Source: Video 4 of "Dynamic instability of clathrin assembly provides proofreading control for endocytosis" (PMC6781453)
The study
The authors rebuild clathrin coat assembly outside the cell. Basal plasma membrane sheets are made by shearing PTK2 cells with sonication, stripped of their endogenous clathrin with Tris-HCl, and incubated with pig brain cytosol. They test how coat assembly and cargo sorting are linked.

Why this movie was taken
It is the two-colour single-molecule experiment, with cytosol and no inhibitor named in the caption. Green is Clathrin-AF555 (95 nM), which marks clathrin-coated pits. Magenta is Clathrin-AF647, so dilute (0.5 nM) that a pit is very unlikely to hold two labelled molecules; each molecule carries about three dyes on average. Overlap of the colours looks white. Single panel, merged, imaged by TIRF, so only fluorescence close to the glass is seen. The methods say that for time-lapse imaging the perfusion pump was set to start 10 frames after imaging began. The caption gives 5 s per frame (the methods say 2 s for single-molecule imaging); the printed clock runs from 5 to 605 s. Scale bar 10 µm.

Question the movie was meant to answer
Where do individual clathrin molecules appear relative to the coated pits, and how long does each one stay?

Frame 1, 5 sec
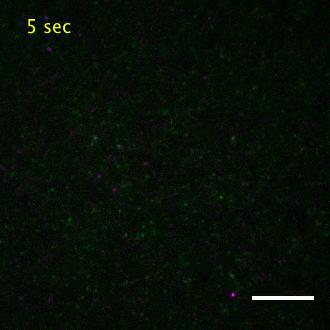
The system is the basal plasma membrane of a PTK2 cell, sheared open so its cytoplasmic face meets the bath and stripped of its own clathrin. The membrane still offers phosphoinositides and transmembrane cargo receptors, while brain cytosol should resupply clathrin, adaptors such as AP2, and accessory and uncoating factors. In cells, AP2 binds PI(4,5)P2 and cargo and recruits clathrin triskelia, three-legged molecules that link into a lattice and curve the membrane into a pit. FRAP in living cells shows that pit clathrin exchanges with the cytosolic pool within tens of seconds, which probably depends on Hsc70 and auxilin.

Clathrin-AF555 will report the coats, and Clathrin-AF647, about 190-fold scarcer, will report single triskelia: where each one lands and how long it stays. A vanishing spot could mean unbinding or bleaching, although about three dyes per molecule should make bleaching more stepwise.

At 5 s the membrane has essentially no assembled coats. Clathrin-AF555 gives only faint, grainy signal with a few weak puncta, fitting a stripped sheet before the pump starts, which should be near 50 s. The few AF647 spots mostly lack a clear AF555 partner, so they are probably background fluorescence or stuck molecules rather than clathrin in pits.

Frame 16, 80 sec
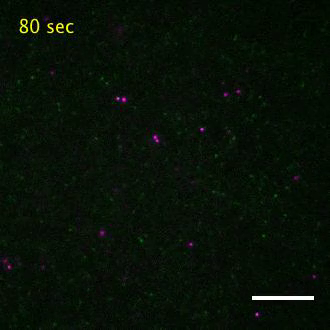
Labelled clathrin has now reached the membrane, but coats are only beginning to form, if at all. Until 60 s the sheet dimmed: the faint puncta and residual AF647 spots faded, as expected if they were stuck fluorophores bleaching. Two new bright AF647 spots, at 20 and 50 s, each lasted a single frame, probably stray molecules touching the surface. The AF555 haze began to rise at 65 s and was about double its minimum by 80 s, while about a dozen bright, compact AF647 spots appeared with scattered weak AF555 puncta. The lag after the nominal pump start near 50 s is probably the time cytosol takes to travel to the sheet.

Each new spot is probably a single triskelion held long enough to image sharply, perhaps by AP2 newly bound to PI(4,5)P2 and cargo. Most have no detectable AF555 partner, though one of a close pair does. Either they sit in nuclei with too few AF555 triskelia to show at this display contrast, or they stuck nonspecifically. If coats grow at these sites, that would favour nuclei.

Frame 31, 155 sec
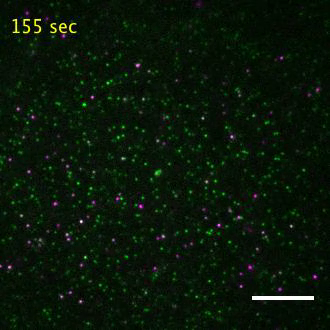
The membrane sheet is now assembling clathrin coats almost everywhere at once. Weak Clathrin-AF555 puncta emerged from about 90 s, numbered roughly 300 by 130 s and nearly 600 by 155 s, and brightened in place. A larger patch near the middle, visible from about 105 s, may be a clustered lattice or an aggregate. Growth at fixed points fits triskelia adding to AP2-anchored nuclei, although AP2 is unlabelled here.

AF647 spots also multiplied, and about three quarters now coincide with AF555, against about one in six expected by chance. Of the AF647 sites occupied at 80 s, six still held a spot at 155 s, and all six had gained AF555. Another spot, present by 115 s, whitened progressively. This supports the nuclei reading: single triskelia were on the membrane before a visible coat grew around them, and probably stayed for over a minute, though replacement is not excluded. Five other early spots vanished within 15 s, mostly without a coat, probably by unbinding, failed nucleation or bleaching. Most coats lack AF647, as its scarcity predicts.

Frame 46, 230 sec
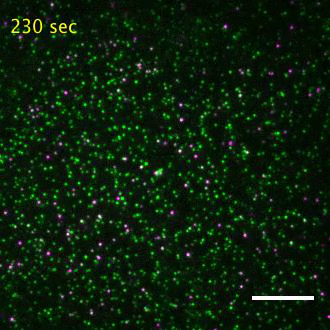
The membrane is filling with coats, and existing ones are growing. Clathrin-AF555 in puncta rose fastest between about 150 and 190 s; by 230 s the rate was about half its peak. Triskelia probably keep adding to anchored lattices, then slow as coats approach full size or gain and loss come closer to balance; fewer free nucleation sites might also contribute.

Individual AF647-clathrin molecules differ in dwell time. One spot on a coat can be followed at the same site from 155 to 230 s, although replacement remains possible. Others lasted only about 10 to 25 s. Of a close pair that landed at 185 and 190 s, one arrived where AF555 was almost absent and whitened strongly by 230 s while losing little AF647, consistent with a retained triskelion in a growing coat; its partner was gone by 220 s. Another spot stayed beside coats without whitening, possibly stuck. The larger patch carried AF647 until 175 s and again from 205 s, so it still accepts clathrin. Coats are denser now, yet about nine in ten AF647 spots coincide with AF555 against one in three by chance, so most of them really are at coats.

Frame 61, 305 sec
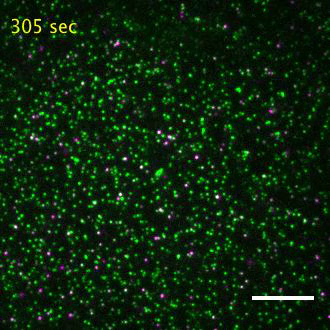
The coats are still growing, though more slowly, while individual triskelia are gained and lost. Clathrin-AF555 in puncta rises by about a third from 230 to 305 s, and its rate of gain falls from about half to under a third of the peak. Puncta stay at the same sites and no wave of coat loss appears. Assembly is probably nearing balance with disassembly, or becoming limited by free adaptor sites.

The larger patch lost its AF647 signal by about 260 s, apart from a brief return at 285 s, but kept strong AF555, so losing one labelled clathrin, or its bleaching, leaves the lattice intact. An AF647 spot beside the patch appeared by 235 s without a clear AF555 coat, then dropped to less than half by 305 s but did not vanish, as expected if a molecule with several dyes bleaches in steps. Elsewhere, one spot arrived at 255 s where there was no AF555 and whitened by 280 s, consistent with a triskelion joining a nascent coat. Another landed at 255 s on an already bright coat and stayed through 305 s. A few coat-associated spots span the full 75 s, so dwell times vary widely. Exchange probably accounts for part of this turnover.

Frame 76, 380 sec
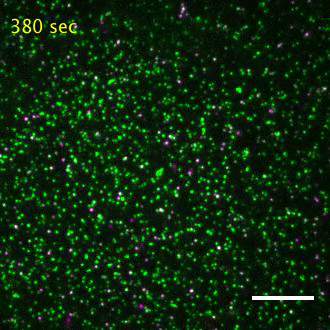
The coats have not quite reached steady state: Clathrin-AF555 in puncta rises by about 12% from 305 to 380 s, and about 66 new puncta appear while only 9 of 940 are lost. Coats that were already visible at 155 s no longer brighten, so the gain comes from younger coats. Single AF647 molecules keep landing, mostly on standing coats, which probably reflects exchange as well as this residual growth.

Some arrivals do mark new coats. One spot landed at 330 s where there was no AF555, and AF555 accumulated under it by about 370 s. Another landed at 350 s on a faint site that brightened clearly by 380 s. Both stayed to 380 s. In the tight cluster above the larger patch, one AF647 spot fell to about half between 355 and 370 s and then held steady while its two neighbours remained, so it probably lost part of its dye, or one of two molecules, rather than leaving.

A blurred AF647 body without AF555 appeared beside the larger patch at 330 s and can be followed frame by frame as it moved about 5 µm away by 355 s. It is probably a loosely bound or aggregated clathrin particle drifting over the sheet, not clathrin locked in a lattice.

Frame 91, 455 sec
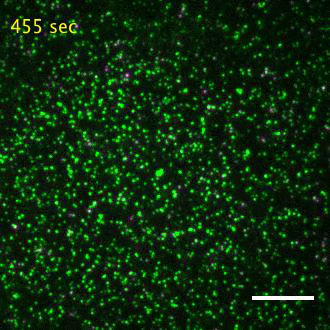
The coats still gain slowly while individual triskelia turn over: Clathrin-AF555 in puncta rises by about a tenth from 380 to 455 s, with about 50 new puncta and 20 lost of about 1,000, so single coats do disappear although there is no wave of loss. AF647 spots again differ in dwell time. Two near the larger patch, one below it and one to its upper left, held their sites from 380 to 450 s. Another landed at 415 s on a coat that was already bright and did not grow, and was still there at 450 s; this is what exchange into a standing lattice should look like. A tight group beside a coat at 415 s was two resident AF647 spots joined by a third, which lay about 1 µm away at 420 s and was gone by 425 s, so it was probably a mobile particle passing through.

At 455 s alone, nearly all AF647 spots dimmed to about a third and spread out while AF555 coats stayed sharp. Independent triskelia would not unbind in step, so this is probably a focus lapse in the AF647 channel. Disappearances at 455 s should not be counted as departures.

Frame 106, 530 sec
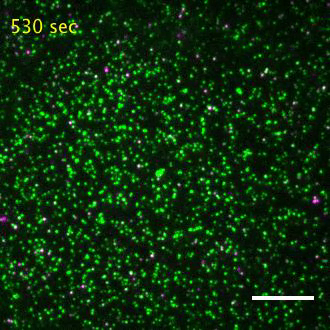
The AF647 signal was back in sharp spots at known sites by 460 s, so the clathrin seen before 455 s had not left, which supports a focus lapse. The coats are now close to steady state: Clathrin-AF555 in puncta rises by only about 5% through 530 s, and few coats appear or vanish.

Under that nearly stable lattice, single triskelia again differ in dwell time. At the site to the upper left of the larger patch, AF647 rose well above its 445 s level by 485 s, so a second labelled molecule probably joined the one already there. From about 500 s this AF647 spot and its AF555 coat shifted together by up to about half a micrometre between frames while neighbours stayed still. Moving as one shows that the labelled clathrin is part of that coat; the coat may be only loosely tethered. Another spot was lost between 465 and 480 s, and a third weakened gradually by 530 s, so bleaching is also possible. A new molecule landed on a coat by 515 s and stayed through 530 s, consistent with continuing exchange.

Near the sheet's periphery, one AF647 cluster is two resident spots joined by a bright third at 515 s. On the opposite side a mobile AF647 body passes a resident spot, probably an aggregate.

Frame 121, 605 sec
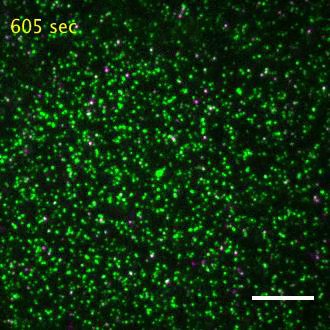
The coats end the movie near steady state: Clathrin-AF555 in puncta, including the larger patch, rises by only about 3% from 530 to 605 s, and fewer than 1% of coats are lost. Single AF647 triskelia still arrive. At 575 s new molecules landed on the coat cluster above and right of the larger patch and on a small clustered coat to its lower left, and another landed on a coat by 585 s; all three were still there at 605 s. None of these coats grew, so the arrivals favour exchange, with unseen departures of mostly AF555 clathrin probably balancing them. AF647 spots overall became somewhat fewer, by bleaching or fewer lasting arrivals.

The site to the upper left of the larger patch lost more than half of its AF647 signal by 545 s but kept a weak spot to the end, more like partial bleaching, or loss of one of two molecules, than full departure. The third member of one peripheral cluster dimmed to nothing by about 595 s while its resident neighbours stayed; the mobile body opposite was gone after 550 s.

Overall, triskelia appear both at nascent sites and on established coats, with apparent stays from one or two frames to several minutes; bleaching and replacement limit exact dwell times.

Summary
Clathrin coats rebuild on a stripped basal membrane when cytosol supplies triskelia and, presumably, AP2 that anchors them to PI(4,5)P2 and cargo. The sheet dimmed until 60 s; by 80 s about a dozen Clathrin-AF647 molecules had landed while Clathrin-AF555 was still mostly haze. AF555 puncta emerged at fixed sites from about 90 s, approached 600 by 155 s and gained clathrin fastest between about 150 and 190 s. At 305 s they held about three quarters of their final signal. The earliest coats then stopped brightening while younger ones kept growing, until total gain fell to a few per cent by 530 to 605 s. About 96% of the coats present at 305 s were still there at the end.

AF647 triskelia kept landing on coats that no longer grew, and disappearing, so the lattice probably exchanges subunits while its total stays balanced. In living HeLa cells, coat clathrin recovers after bleaching with a half-time of about 4 s (PMC6279376). The joint AF647 dimming at 455 s reversed by 460 s and was probably a focus lapse.

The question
Individual triskelia appear at coats: from 180 s about nine in ten AF647 spots coincide with AF555, against 26 to 43% at positions displaced at random. What they join changes with time. Up to 155 s, about four fifths of the landings that lasted 50 s or more came to sites without detectable AF555, and about three quarters of those sites then grew a coat. After 235 s, about 70 to 80% came to standing coats, roughly twice the chance rate.

Apparent stays are broad. Of bright spots landing between 85 and 230 s, about a third were gone within 10 s, about half lasted beyond 50 s and about 15% beyond 300 s. These are site occupancies. Replacement lengthens them and bleaching shortens them: the brightest spots had usually lost more than half their light before vanishing, as molecules with several dyes would. True dwell times remain unresolved.

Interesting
First, coats persist for minutes although cytosol should contain uncoating factors. Many may stall before scission while still exchanging clathrin; the persistence is clear, the stalling a guess. It may not be indefinite: in the longer single-colour recording (Video 1), coat signal peaks near 450 s and falls to about 57% by 900 s, through coat loss or bleaching. A dynamin marker, a membrane-impermeant probe of pit closure and varied laser exposure would separate these.

Second, lasting AF647 landings fell much less than net assembly did. Between 310 and 380 s landings that stayed at least 15 s were still about two thirds as frequent as between 160 and 230 s, while net AF555 gain had dropped to about a quarter of its peak. That excess of arrivals over growth is the best evidence here for exchange. Depleting Hsc70 or auxilin from the cytosol should reduce it if exchange needs uncoating; so far that dependence is unproven here.

Third, one coat near the larger patch began to shift by up to half a micrometre from about 500 s, carrying its AF647 molecule with it. It may be a deeply invaginated or nearly detached coat on a thin membrane neck, though a loose patch of sheet is possible. A membrane dye and faster imaging would tell.

